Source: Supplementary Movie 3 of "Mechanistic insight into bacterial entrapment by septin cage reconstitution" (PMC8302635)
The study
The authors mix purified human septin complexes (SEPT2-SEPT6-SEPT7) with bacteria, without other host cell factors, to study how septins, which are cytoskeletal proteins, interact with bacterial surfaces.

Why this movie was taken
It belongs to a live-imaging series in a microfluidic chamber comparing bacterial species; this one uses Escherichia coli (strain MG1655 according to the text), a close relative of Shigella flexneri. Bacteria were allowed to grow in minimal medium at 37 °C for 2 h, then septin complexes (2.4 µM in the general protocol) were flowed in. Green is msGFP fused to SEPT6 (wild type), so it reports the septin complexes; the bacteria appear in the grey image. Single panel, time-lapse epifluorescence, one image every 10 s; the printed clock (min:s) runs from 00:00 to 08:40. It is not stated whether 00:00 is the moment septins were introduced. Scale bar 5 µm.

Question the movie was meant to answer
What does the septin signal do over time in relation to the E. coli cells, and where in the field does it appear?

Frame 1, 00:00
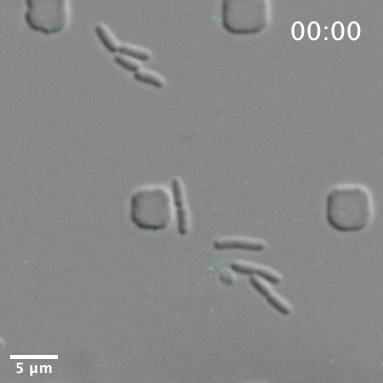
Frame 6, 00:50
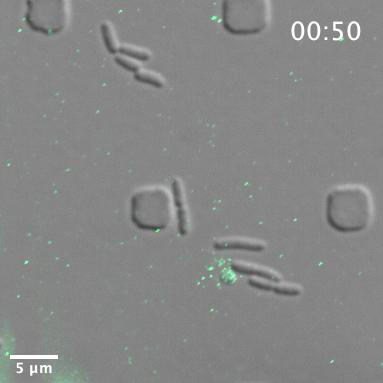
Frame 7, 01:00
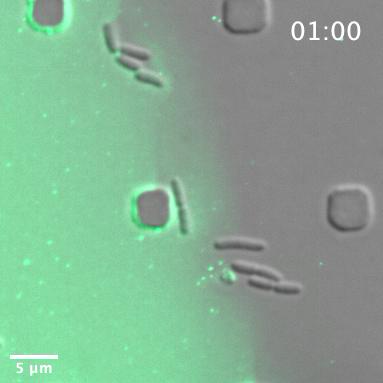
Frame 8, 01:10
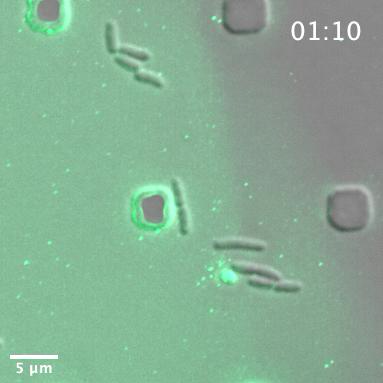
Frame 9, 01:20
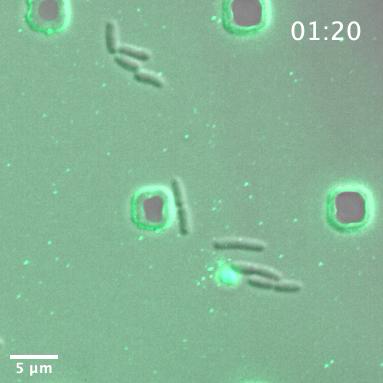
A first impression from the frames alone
One unidentified round body captures septin strongly while the intact E. coli pole beside it stays bare. Seen: the body carries faint specks at 00:00, a granular coat by 00:40-00:50 before the soluble front arrives, heavy loading from 01:10, and the brightest signal in the field to 08:40. The adjacent pole never gains a distinct cap. Known: septins prefer anionic lipids such as cardiolipin and micron-scale curvature. Inference: the body may be a damaged cell or spheroplast exposing lipids that an intact envelope hides, so septins would sense envelope breach rather than bacterial shape. Sticky debris remains possible, and this is a single object.

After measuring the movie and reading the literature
One unidentified blob holds septin beside bare bacteria
In one movie made to show that septins ignore E. coli, one round particle of unknown nature gathers and keeps septin while 10 measurable bacterial poles away from it show none, but nothing in the movie tells whether the particle is a broken bacterium or sticky debris.

First, what could not be tested: whether the round body is a breached cell. That needs death and membrane dyes, membrane-free debris and GFP-alone controls. The movie has none, and there is one body in one movie.

The movie is a negative control: E. coli should not gather septin. At the 10 of 14 segmented poles clear of the body and pillars, they do not: mean -0.30, SD 0.49, where a simulated faint cap reads +0.83 on average. Two poles beside a pillar read +2.1 and +0.7, probably pillar glow.

The exception is a round body, about 1.4-1.7 um, near one rod's pole. It is visible in the grey image from 00:00 and stays put while rods swing in the flow. Its signal over background rises from 7 to 91 by 03:20. By 08:40 background has fallen from 40 to 13, a pillar rim from 120 to 39 and distant specks from 12 to 0, while the body stands at 102. It therefore keeps septin better than the chamber does. It does not show further gain: its raw signal fell from 131 to 108, and most core pixels are near saturation from frame 8.

Two parts of the first reading fail. The touching pole cannot be called bare: it reads +34 inside the body's glow. The early granular coat appears as specks brighten across the field, and the body then dims by a third, so focus or display is mixed in. The body is also the brightest object only late; a pillar rim exceeds it mid-movie.

A broken cell exposing lipid fits its size and place, and SEPT2/6/7 binds vesicles of bacterial lipid; the source paper argues that LPS hides the surface. Debris or a septin aggregate fits at least as well: bright specks cover the floor, clumps occur in other movies, and GFP-septins can form puncta. Round shape is undecided: A22-rounded wild-type Shigella did not bind, but the authors blame displaced IcsA, and rounded rfaL mutants bound in part. Non-growing Shigella bound almost none, which does not test a breach.

In the text read, the paper does not mention the body. A referee asked for spheroplasts, another argued for exposed anionic lipids; lysis was noted with data not shown.

Verdict: a real, single, unidentified particle that retains septin. The cause is untested. Permeabilised and intact E. coli side by side, with the controls above, would decide.

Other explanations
Sticky protein or mixed debris, or a septin aggregate that gathers more septin, about 40%. For: specks across the floor and round the body are green before the front; green clumps in other movies; GFP-tagged fly septins form puncta and septins bundle in low salt. Against: keeps more signal than specks or pillars, though a thicker aggregate also would.
Non-specific adsorption to chamber residue or material, about 10%. For: pillar rims turn bright despite Triton passivation. Against: rim falls by two thirds; body does not, but body is clipped.
Living round E. coli (spheroplast, L-form, minicell), about 7%. Against: no growth or shape change seen in 8 min 40 s. The review-file drug data are weak here: A22-treated WT Shigella did not bind, but the authors attribute that to displaced IcsA, which E. coli lacks; A22-treated delta-rfaL still bound in nearly half of cells (about 47% in Rebuttal Fig. 2c), though described as dramatically reduced. So roundness neither triggers nor prevents binding.
Other, about 5%. Pure optical or display artefact, about 3%: the DIC body is there from frame 1, but display does distort size and time course.

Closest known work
Nearest: PMC6299245 (opened, passages): SEPT2/6/7 binds cardiolipin and vesicles of total S. flexneri lipid, less without cardiolipin. Same: exposed bacterial lipid is enough. Differs: purified lipids, no breached cell beside intact cells. 
PMC8302635 (opened, source): LPS masks the Shigella surface; truncation or IcsA admits septins. Differs: mutants and growing cells, not a damaged wild-type E. coli. 
PMC8099429 (opened, passages): fly septins bind anionic bilayers electrostatically as a stable layer; GFP puncta occur. Supports both lipid and aggregate readings. 
PMC13732209 (opened, passages): septin binding slows Shigella and alters membrane potential; no breach comparison in passages read. 
PMC6526865 and PMC4931556: search listing only. 
Left as new: only that one unidentified particle in an E. coli field retains septin. No paper found on septin choosing breached over intact E. coli, from 7 searches of titles and abstracts (36 among them, six returned here).

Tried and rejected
Loading kinetics: clipped from frame 8, field-wide steps. Late further gain: rejected, raw signal falls 131 to 108. Ring versus solid: clipped core, z-stack acquisition. Touching-pole test by sectors: halo and specks dominate. Pre-front coating as specific: distant specks rise together. Repeats: not a fair test. A22 data as evidence against roundness: withdrawn as weak, since IcsA loss explains the WT result.

